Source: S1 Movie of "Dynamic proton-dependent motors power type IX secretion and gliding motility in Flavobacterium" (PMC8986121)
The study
The authors examine GldL and GldM, two inner-membrane proteins of Flavobacterium johnsoniae proposed to form a motor involved in protein secretion and gliding. They ask what energy source is used, how the two proteins interact, and where they are in the cell relative to the surface adhesin SprB.

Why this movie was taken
To follow GldL in a live cell. GldL carries a short alfa tag at its C-terminus, expressed from its native locus. A nanobody fused to green fluorescent protein (NBalfa-sfGFP), induced with 1 mM IPTG for 1 h, binds the tag, so the bright signal reports tagged GldL plus any unbound nanobody. Cells lay on a 2% agarose pad and were imaged by Hilo fluorescence microscopy. Single greyscale panel, a narrow strip showing one representative cell (same time course as Fig 6B); 15 frames, 300 ms apart, so about 4 s if no frames were dropped. No clock or scale bar is visible in the frames supplied.

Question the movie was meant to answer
How is the GldL signal distributed along the cell, and does that distribution change over time?

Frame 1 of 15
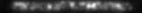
The cell is a single long *Flavobacterium johnsoniae* rod whose inner membrane carries GldL, the proposed proton-driven partner of GldM. Structural work on related complexes shows five GldL surrounding two GldM, whose periplasmic parts reach toward the outer membrane (PMC10202324). Rotation of GldM is thought to pass force to the type IX secretion machinery and to the gliding apparatus, which carries the adhesin SprB along an apparently helical path on the surface. The alfa tag sits on GldL's cytoplasmic end, where the cytoplasmic nanobody can reach it.

At this moment GldL is unevenly distributed: compact foci and broader patches lie at irregular intervals along nearly the whole cell, with the brightest pair off mid-cell and no exclusive accumulation at the poles. How many motors one spot holds cannot be read from its blur-limited size. One complex already carries five GldL, and in *Porphyromonas* about 18 such complexes are thought to join one outer-membrane ring (PMC10202324), so the brightest spots probably hold several. The dimmer signal between them could be dispersed GldL, out-of-focus complexes or unbound nanobody. Some patches run obliquely across the cell, but one projected image cannot establish a helix.

The test is whether these clusters hold their places, as expected of anchored motors, or travel along the cell, as SprB does. One frame cannot decide that.

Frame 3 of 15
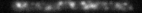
GldL behaves as a mixed population over these 0.6 s: some clusters hold their places while others rearrange. The focus near mid-cell barely moves, and the neighbouring group that held the brightest pair keeps its position but dims and changes shape. Elsewhere, the solitary focus on the other side of mid-cell fades within one 300 ms step, and a softer spot then lies nearby, closer to the cell edge. Near that same end, a broad patch gives way to a compact bright focus with a weaker neighbour.

The stable foci suggest that some GldL is held in place, perhaps through GldM and the outer-membrane machinery, though slow diffusion of large complexes could look similar. The changing patches probably reflect mobile GldL moving within the membrane or in and out of the illuminated layer; unbound nanobody may add to the diffuse signal. SprB elsewhere travels at a micron or more per second, but no clear cell-wide procession of GldL appears here. Identities of the fading spots remain uncertain at this frame rate.

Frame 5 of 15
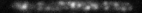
GldL keeps its punctate layout over these 0.6 s, while material is redistributed locally among and around the clusters. The mid-cell focus again holds its place and stays bright, and the lower member of the neighbouring group sharpens almost where it was. This persistence strengthens the case that some GldL is anchored or moves very slowly.

Other complexes appear more mobile. The upper focus of that neighbouring group stays nearly still for one step; by the next, that site has emptied and a compact spot lies closer to the mid-cell focus and the cell's long axis. A short displacement of one cluster is the simplest reading, but fading beside a newly visible cluster would look the same. Near one pole, the brightest signal switches from the outer to the inner of two adjacent foci, probably through exchange, merging or a change in focal depth. A solitary focus farther along dims in place, so loss of brightness does not always mean travel.

These changes show no shared direction along the cell.

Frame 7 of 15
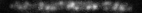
GldL clusters prove to be short-lived in places, while other sites keep theirs throughout this 0.6 s. Near one pole, the inner focus stays bright for one step, then gives way within the next 300 ms to several weak patches. Bleaching alone is unlikely, because clusters elsewhere brighten in the same step. The complexes probably dispersed in the membrane or left the illuminated layer.

The mid-cell cluster keeps its site but spreads into an oblique patch, so its position is steadier than its composition or arrangement. The compact spot that had appeared beside it is gone one step later, and a focus then emerges closer to mid-cell, toward the opposite cell edge; whether it is the same cluster cannot be told. In the next group, an oblique patch condenses into a round focus, and the resulting pair then holds still. Between mid-cell and the dispersing pole, a faint area brightens into a doublet.

These local gains and losses fit clusters exchanging or regrouping better than shared transport along a track.

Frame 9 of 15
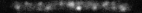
GldL gathers at one site while breaking up at others nearby, and the mid-cell cluster stays in place throughout. The small focus that emerged beside it brightens over both steps into the strongest signal in the cell. It shifts away from the mid-cell cluster by only about 2% of the cell length in 0.6 s, far too little for SprB-like travel. Because it gains signal almost in place, more GldL probably joined it, although a cluster rising into better focus would also brighten.

The neighbouring pair loses its inner member, mostly within the first step, while the outer one keeps its site but dims. On the other side, the doublet likewise becomes a single focus, which then weakens. Near the pole where a cluster had dispersed, a compact focus builds from weak patches. That cluster loss therefore did not leave the region permanently empty, though whether the same complexes regrouped is unknown.

Gains and losses again occur site by site, favouring local exchange around some persistent sites.

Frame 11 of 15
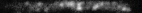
GldL keeps regrouping, but at the brightest site the redistribution now runs across the cell rather than along it. The strong focus beside mid-cell brightens for one step, then resolves into two connected spots across the cell's width without shifting along its axis. This supports several complexes at one site, probably a second cluster arriving and partly separating, though overlap from different depths could look similar. The mid-cell cluster keeps its location but spreads.

In the next group, a round focus stretches obliquely while the neighbouring patch shifts toward it, and within 0.6 s they form a nearly continuous band. This probably reflects clusters meeting; so brief an alignment is weak evidence for a helical track.

The compact focus near one pole dims, then vanishes, and an inner patch brightens briefly before fading to a weak remnant. Two foci lying between those sites stay in place and remain distinct, and one of them brightens slightly. The losses are therefore local to individual sites rather than a uniform dimming of that end. Dispersal of the clusters explains this pattern well, although the extreme tip alone could also have left the illuminated layer.

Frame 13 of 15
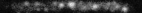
GldL redistributes abruptly between neighbouring sites. The paired cluster beside mid-cell loses most of its signal within one 300 ms step, leaving only faint patches. In that same step, the broad mid-cell patch condenses into the brightest focus in the cell, which then holds still. The mid-cell site gains less than half of the signal its neighbour loses, so a simple hop of the whole cluster, about 6% of cell length, does not account for the change. More probably the mid-cell patch regrouped, perhaps with some complexes from the pair, while the rest of the pair dispersed or left the illuminated layer. Uniform bleaching cannot explain it.

The oblique band in the next group survives one step, then gives way to a round focus at its inner end. Its brief life further weakens it as evidence for a lasting helical track.

Meanwhile, the focus on the other side of mid-cell and the one near the brighter pole nearly keep their positions and become more compact. In the dimmer end weak foci remain, and one strengthens in place while its outer neighbour's site stays empty. Stable and rapidly changing clusters coexist, with no shared procession along the cell.

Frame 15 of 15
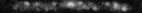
GldL ends the movie as it began, in clusters along the whole cell, while individual sites keep changing. The compact focus on the other side of mid-cell, which had held its place and brightened, vanishes within one 300 ms step, leaving diffuse signal. Its complexes probably dispersed or left the illuminated layer, so even a focus that looks anchored for a second can be lost abruptly. The mid-cell cluster remains the brightest and stretches along the cell while barely moving.

The round focus formed from the oblique band survives. It stays compact and in place for one step, then dims and slips toward the cell edge without moving along the axis. Other foci do not shift the same way, so this is not the whole cell rolling; the cluster may drift around the membrane, although a different one could have come into view. Between it and mid-cell, a focus brightens for one step and fades, while another strengthens toward the opposite cell edge. Near the brighter pole, the outermost focus dips and partly recovers in place, while its inner neighbour condenses and brightens.

Over about 4 s, GldL therefore shows a lasting punctate distribution with local rearrangement and no shared procession. This fits many dispersed motors, which could together push SprB along its track, but this movie shows neither SprB nor motor activity.

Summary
GldL lies in the inner membrane with GldM, and the pair is proposed to form a proton-driven motor that powers type IX secretion and SprB movement. Here the tag-binding nanobody shows GldL as foci and patches along nearly the whole rod from 0 s, over a dimmer background that may include unbound nanobody. From 0 to 1.8 s some foci faded, shifted or dispersed within single 300 ms steps, while the mid-cell cluster kept its site. By 2.4 s a neighbouring focus had become the brightest in the cell. It split across the cell's width by 3.0 s and lost most of its signal by 3.3 s, as the mid-cell patch condensed. A nearby oblique band formed by 3.0 s and became a round focus by 3.6 s; that focus persisted, dimmer and nearer the cell edge, at 4.2 s. A focus on the other side of mid-cell, steady until then, vanished between 3.6 and 3.9 s. The bright clusters probably hold several motors each, with local exchange around persistent sites.

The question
GldL is distributed as multiple irregularly spaced foci and patches along the cell, with no exclusive polar accumulation and no stable helix, and individual foci can change within 300 ms. Frames 1, 5, 9 and 15 show that the punctate layout persists; frames 11 to 14 show clear examples of abrupt change, but rearrangement goes on throughout. The pattern along the cell stays recognisable for about half a second to a second and then largely loses its likeness to the starting one, apart from a few retained sites such as mid-cell. It best matches later frames without any displacement, so there is no shared travel along the axis; a minority of clusters moving fast in both directions could escape notice. The movie answers clearly that the distribution is punctate and changing. It answers only partly how it changes: at this frame rate, diffusion, cluster exchange and movement out of the illuminated layer cannot be separated. Rising noise suggests bleaching, so only relative brightness is informative, and only one cell is shown.

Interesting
1. Some axial positions are reused. Foci recur near mid-cell and in the next group (frames 1, 5, 9, 11, 15), which could mean that GldM, the outer-membrane machinery or the cell wall marks preferred sites. Positions coincide across frames about 1.2 s apart more than randomly shifted ones do, but the evidence is weaker over 2 s. Confidence is low to moderate, given one cell, crowded foci and clusters that may simply move slowly. Longer, faster tracking against randomised positions, with and without GldM, would test it.

2. Rearrangement can run across the cell. Beside mid-cell and in the next group, signal changes side or splits across the width at nearly constant axial position (frames 5, 9, 11, 13, 15), suggesting circumferential drift or exchange. Confidence is low to moderate, because separate clusters could alternate. Three-dimensional single-particle tracking, with and without a proton-gradient inhibitor, would test whether it is active.

3. The outermost part of one end loses its signal by 3.0 s and partly regains it by 4.2 s, while foci just inside it stay sharp and in place. GldL there may disperse and regather, or only the tip may lift from the illuminated layer. Confidence is low. A uniform membrane dye imaged simultaneously would separate tip movement from GldL loss.

